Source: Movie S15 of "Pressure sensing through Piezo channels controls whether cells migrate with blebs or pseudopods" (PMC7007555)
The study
The authors use a "cell squasher", a plunger that presses on an agarose overlay, to apply defined uniaxial loads to Dictyostelium amoebae moving on glass under the agarose. They film the projections the cells make (blebs or pseudopods) and test which channels matter for the response to load.

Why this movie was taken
It shows mutant cells lacking the single Dictyostelium Piezo stretch-operated channel (pzoA-null) at a load of 1,600 Pa, higher than the 400 Pa used in most experiments. Green is a fluorescent reporter, most likely for F-actin (probably ABD120-GFP, as elsewhere in the paper; not stated for this movie). Cells are probably aggregation-competent and chemotaxing to cyclic AMP under 0.5% agarose. Single panel, 100 frames; no clock or scale bar is visible in the frames supplied. Frame interval, and whether load begins during the movie, are not known. Movie identified from file number and text; the caption is uninformative.

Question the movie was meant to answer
What kinds of projections do Piezo-null cells make at this high load, and does their shape or behaviour change during the movie?

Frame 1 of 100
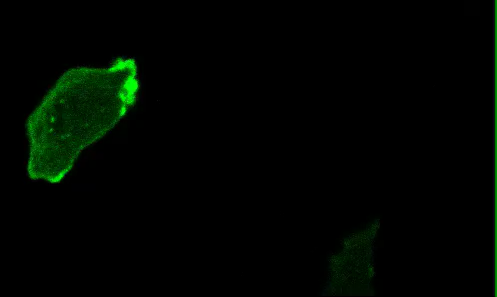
This Dictyostelium amoeba moves by pushing out its edge in either of two ways. In a pseudopod, Arp2/3-driven actin polymerization pushes the membrane forward, so the projection is filled with F-actin from the start. In a bleb, myosin II contraction raises internal pressure until the membrane tears off the cortex and fluid inflates it; the bulge starts bare, leaves the old cortex behind as a fading actin scar, then builds a new cortex. In wild-type cells, squashing is known to favour blebs. Piezo, which admits cations such as calcium when membrane is stretched, is a candidate load sensor, and this mutant lacks it, so the movie tests which projections remain at 1,600 Pa.

At this point the cell is polarized and looks broad and probably flattened. Assuming the reporter marks F-actin, a thick, lobed actin mass at one end fits a ruffling pseudopodial front, while a thin cortex lines the flanks and a smaller patch caps the opposite end, perhaps a contractile rear; one frame cannot prove direction. The few internal puncta may be endocytic or substrate-facing actin foci. No clear actin-poor bulge with a scar is visible, though a dark pocket within the front could be a small one. The dimmer neighbour probably expresses less reporter.

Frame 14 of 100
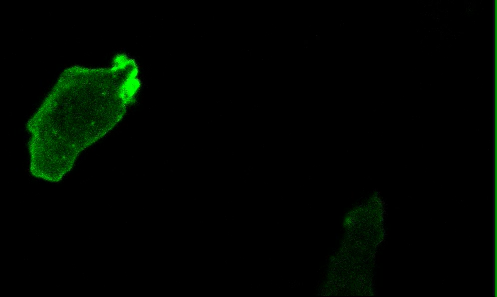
The labelled Piezo-null cell keeps remodelling actin at one end but gains almost no ground. The thick actin mass there rearranges its lobes and pushes out a small knob at its upper corner, while the flanks and opposite end hardly move. Continued polymerization is probably offset by actin turnover, or the load prevents the cell body from following. The actin cap at the opposite end fades within the first few frames and stays dim to the end of this interval, which weakens my suggestion of a contractile rear. Puncta appear and vanish within the cell, as expected of short-lived actin foci.

A small bump juts from one flank within about one frame early on and then persists. It is dim at first, and a brighter cortex line stays at the old edge beneath it, as in a small bleb; but that line does not clearly fade as a scar should, so a minor pseudopod is not excluded. Late in the interval a still smaller, dim bulge appears at a corner of the opposite end and fills with reporter over the next frame or two, another possible tiny bleb.

The dimmer neighbour does advance, mostly in the first two-thirds of the interval, then widens near its tip. Mutant cells can therefore still protrude here, though its reporter is too faint to classify the projection.

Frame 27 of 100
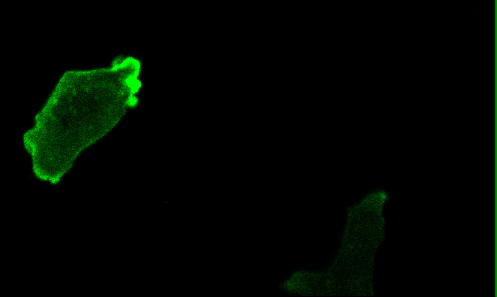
The labelled Piezo-null cell is now assembling actin at several places along its edge, yet still does not travel. Its thick front stays put: the upper knob fades and shrinks while the arch beside it thickens and a lower knob rounds up, so actin is being redistributed rather than driving an advance. A new bulge appears within one frame on the far flank, just below the earlier bump, then persists and broadens slowly. It already carries at least as much reporter as the adjoining cortex when first seen, and no scar lies clearly behind it, which favours a small pseudopod, though a bleb that rebuilt its cortex between frames would look similar. The cortex at the end opposite the front also brightens again, so actin assembly there comes and goes.

The dimmer neighbour reshapes its tip, then puts out a side branch that lengthens over the second half. Both ends become modestly enriched in reporter, suggesting actin-driven pseudopods. Competing protrusions like these probably mean polarity is poorly focused, but missing Piezo cannot be blamed without a control.

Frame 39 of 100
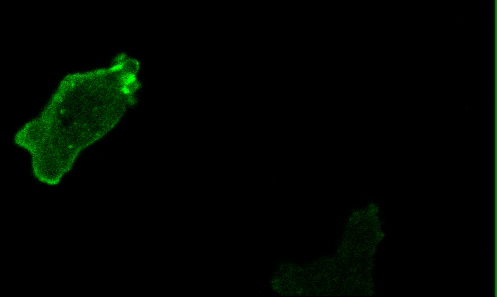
The labelled Piezo-null cell is shifting its protrusive activity from its original actin-rich end to the far flank. The flank bulge grows into a broad lobe, absorbs the small bump above it and ends with a pointed tip. Early in the interval its edge steps out dim in one frame and fills with reporter over the next two or three, as a small bleb would; the remaining growth is gradual behind a reporter-rich edge, which fits a pseudopod. A mixed projection is therefore likely. The former flank cortex does not vanish behind the lobe: it stays as a faint line across the base, too long-lived for an ordinary bleb scar.

At the opposite end, the lower knob fades and the thick arch thins, mostly late, leaving a thin rim and a few dense foci. Actin is probably being disassembled there. Both cells dim, so bleaching or focus drift may contribute, but this end loses more than the lobe. That weakens my reading of it as the leading front; it may be a rear or an abandoned front.

The neighbour also redirects: its upper tip retracts while its side branch widens and extends. Both mutants therefore remain able to reorient, although the cell bodies barely move.

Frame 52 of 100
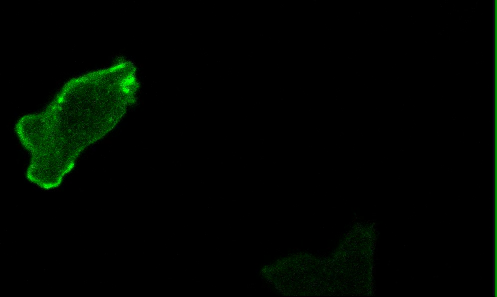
The labelled Piezo-null cell now divides its actin assembly between the flank lobe and the end opposite the old front. That end builds a dense cap early, which then spreads into a broad rim as the tip edges outward, and a small reporter-rich bump forms beside it late. The flank lobe stays pointed, then rounds out fairly quickly midway and keeps a strong actin edge. This best fits two competing pseudopods, although a bleb that rebuilt its cortex between frames could explain the sudden rounding.

The old front briefly condenses into thick actin clumps, so my reading of simple disassembly there was premature; afterwards its knobs shrink, as expected of a retracting rear. One knob is a dim dome beside a bright line, resembling a bleb and scar, but the line does not fade as a scar should. A lasting focus appears where the flank bends inward, perhaps local contractile cortex.

The neighbour's upper arm retracts and leaves fine spikes at its end, probably retraction fibres where it still sticks to the glass. Its side branch sharpens and extends early, then slips back a little and broadens, continuing its turn.

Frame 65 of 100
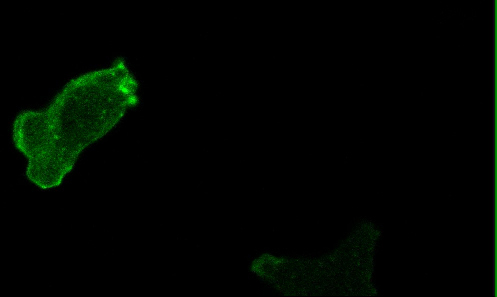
The labelled Piezo-null cell now favours the flank lobe over the neighbouring tip. The lobe widens first, partly filling the notch between them, and builds a dense actin corner around the middle of the interval before that focus disperses. In the last frame its outer edge jumps forward by about 2% of the cell's length while the bright cortex line stays exactly where the edge had been, leaving a dimmer rim outside it. Such a step, with the cortex left behind, is what a small bleb does, and it is the best candidate so far. The outer rim already carries reporter, so a thin actin-driven extension is not excluded; fading of the inner line would favour the bleb. The tip stalls as its rim thins.

The cortex along the adjoining flank spreads into a diffuse band and its focus disappears, which weakens my idea of lasting contractile cortex there. The old front keeps compact actin clumps in small knobs, consistent with a rear. The bright line there shortens to a spot while its dome persists.

The neighbour extends its side branch, whose rounded tip gains reporter, supporting a pseudopod, while its shrinking upper arm still trails a few fine spikes.

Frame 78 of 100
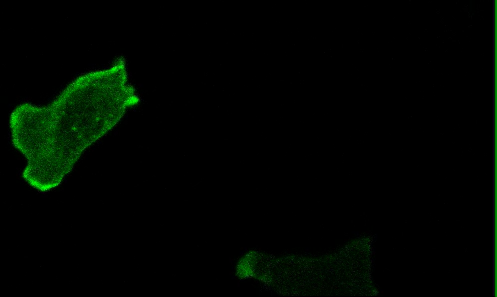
The labelled Piezo-null cell continues to push with both projections while its old front shrinks back as a rear. In the flank lobe, the inner actin line stays at the former edge and fades over about five frames while the outer rim strengthens into the single new cortex. Stationary old cortex fading as new cortex forms outside it is the sequence used to recognize Dictyostelium blebs [PMC6375592], so this small step was probably a bleb; without a membrane marker, a brief pseudopodial extension cannot be ruled out. The lobe then widens slightly as actin concentrates at its upper corner.

The neighbouring tip had only paused: a dense focus on its side lasts about half the interval and fades as a strong cap assembles along the end, which edges outward. Probably the two fronts still compete for actin regulators.

At the rear, the edge draws inward between knobs that brighten in turn, probably adhesions or contracting remnants.

The neighbour's side branch lengthens steadily; its actin arch becomes a dense cap, strengthening the pseudopod reading, while its upper arm retracts.

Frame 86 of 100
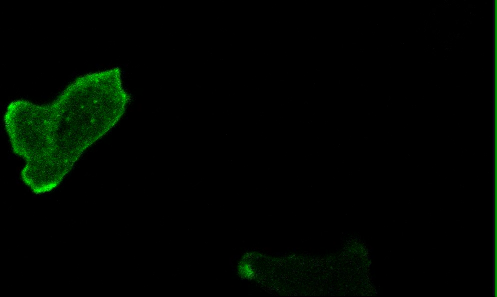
The labelled Piezo-null cell is now clearing its old front as a true rear while the lobe on the other side gains a little ground, so retraction and protrusion have become coordinated. The lower rear knob starts dense in actin and shrinks steadily; small foci appear just inside its base midway, then mostly disperse, leaving a nearly smooth edge. This fits adhesions releasing and myosin-driven cortex drawing the remnant in, though myosin is not labelled. The upper rear spike shortens more slowly to a corner.

The flank lobe concentrates actin at its upper corner as that corner edges outward, while the neighbouring tip compacts its cap and then spreads it along the end. Both stay reporter-rich without a bare bulge, favouring pseudopods. Puncta become more numerous midway, perhaps endocytic or substrate-facing foci, although a small focus shift could also expose them.

The neighbour's side branch stalls: its cap condenses into a focus behind a dim rim. Its upper arm rounds and draws in.

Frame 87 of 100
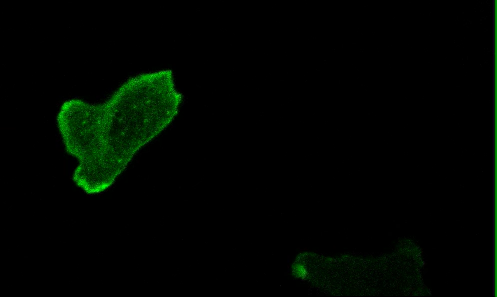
Neither Piezo-null cell migrates appreciably here: both jump the same distance in the same direction while keeping their shapes, so the field was moved, probably to keep the labelled cell, which had neared the edge, in view. So little remodelling also suggests that not much time passed during the move.

Within the labelled cell, the lower tip redistributes its actin. The cap that was densest along the end extends as clumps onto the side facing the flank lobe, with almost no outward movement, probably reflecting local turnover and new assembly at an existing pseudopod. The lobe keeps its reporter-rich rim, with no bare bulge or new scar, so nothing here adds evidence for blebbing. Once the field shift is discounted, the rear margin has drawn in slightly further, at about the pace of the preceding frames, so retraction continues. Several puncta in the cell body persist, suggesting actin foci that outlast one frame.

The neighbour's side branch keeps its compact focus behind a dim rim and remains stalled.

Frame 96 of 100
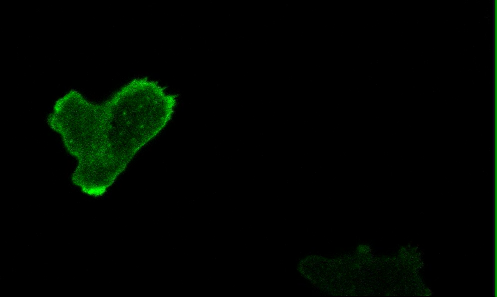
The labelled Piezo-null cell keeps retracting its rear while its two fronts reorganize their actin. The upper rear corner draws in steadily and rounds off, leaving short, fine reporter-positive spikes along the edge. These are probably retraction fibres, membrane tethers held where the rear still sticks to the glass, although filopodia could look similar.

The lower tip first carries two actin clumps; the one facing the flank lobe fades and a single dense cap remains at the end, with almost no advance. The flank lobe pushes out a small point that quickly becomes dense in actin, then builds a thick actin band at its outer upper edge and gains slight ground. Just below that band, a small rounded bump with a dim rim appears within the last couple of frames, with a faint cortex line still lying across its base at the former edge. Its speed, weak rim and line left behind suit a small bleb, though a nascent pseudopod is possible.

The neighbour abandons its side branch: the focus disperses and the tip draws back slightly. Around then, a new reporter-rich knob emerges from its upper edge and persists, so protrusive activity has shifted again.

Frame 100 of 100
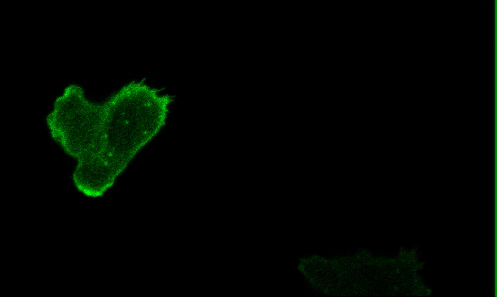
The labelled Piezo-null cell keeps drawing in its rear while both fronts stay active, so its body now shifts toward the lobe and tip. The rear margin withdraws gradually, and its fine spikes stand out farther as the body pulls away, supporting retraction fibres over growing filopodia. The lower tip's compact cap spreads into a crescent as its end rounds out, suggesting broader polymerization with little advance.

The flank lobe makes a cluster of small bleb-like steps. The dim-rimmed bump gains a bright rim in the very next frame while the line across its base weakens. A small knob then pushes from the upper corner, dimmer than the cortex line that stays beneath it, and in the final frame the lobe's lower edge steps outward in the same way. Each adds only about 1% of the cell's area, and quick actin-driven bumps remain possible.

The neighbour's upper knob flattens abruptly midway, so it was only a brief protrusion.

Overall, these mutants still protrude and change shape at 1,600 Pa, mainly through broad, actin-rich pseudopods, with a few small steps that may be blebs. That is compatible with Piezo helping load induce blebbing, but this movie lacks the wild-type control needed to show it.

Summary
Dictyostelium moves by actin-driven pseudopods, by pressure-driven blebs, or by both, and must coordinate protrusion with withdrawal of its rear. If the reporter marks F-actin, the labelled Piezo-null cell starts with its strongest actin assembly in a lobed mass at one end (frame 1). That mass rearranges without advancing while new sites compete along the edge. By frame 39 a lobe has grown from the far flank, and by frame 52 the end opposite the old front has built its own actin cap. Both projections persist to the end. The original front breaks into clumps and shrinking knobs, and from about frame 78 it clearly retracts without pause, so polarity has largely reversed and the cell, nearly stationary until then, begins to shift. Fine spikes, probably retraction fibres, mark this rear in frames 96–100. The dim neighbour, mostly outside the field, extends a side branch, stalls and then draws it back. The shared jump at frame 87 is a field shift. Elapsed times are unknown; clocks in three other movies of the study run at 1 or 2 s per frame.

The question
Partly answered. At 1,600 Pa, these Piezo-null cells make mainly broad, reporter-rich projections that resemble pseudopods (frames 39, 87 and 100). Small bleb-like steps also occur. The best is at frame 65: the edge jumps out, the cortex line stays at the old edge and fades over about five frames as a new rim forms outside it, the sequence described for blebs [PMC6375592]. Others appear near frames 3, 30 and 96–100. None is unequivocal, since no membrane marker shows a bare bulge, and each adds at most about 1% of the cell's area; a visibly blebbing cell in another movie of the study (S2, condition not stated) gains 2–5% in its larger single-frame steps. Shape does change: the labelled cell goes from elongated (frame 1) to forked (frames 87–100). Net travel is about one fifth of a cell length, two-thirds of it after frame 75. Two cells, an unknown frame interval and no unloaded or wild-type comparison prevent attributing this to missing Piezo or to load.

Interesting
First, both cells send their main new projections toward the same side (frames 39–87). A shared cyclic AMP gradient could redirect them, which would mean gradient sensing survives without Piezo. Confidence is low with two cells, one of them cut off by the field edge; one could move a cyclic AMP source under constant load and track many cells.

Second, a diffuse reporter band persists where the flank lobe joins the body, from about frame 30 to frame 100, far longer than a bleb scar should. It continues from the flank cortex that was there before the lobe grew, so it is probably a cortical remnant; a contractile boundary between competing fronts or a step in cell thickness could maintain it. I am fairly sure of its origin but unsure why it lasts; imaging myosin II, a membrane dye and z-stacks would separate these.

Third, fine spikes appear on the labelled cell's retracting rear (frame 100) and earlier on the neighbour's retracting arm (frames 48–60), suggesting residual adhesion that may limit travel. Confidence is moderate for retraction fibres. Interference reflection microscopy, less adhesive glass and varied loads, with wild-type controls, could test this.

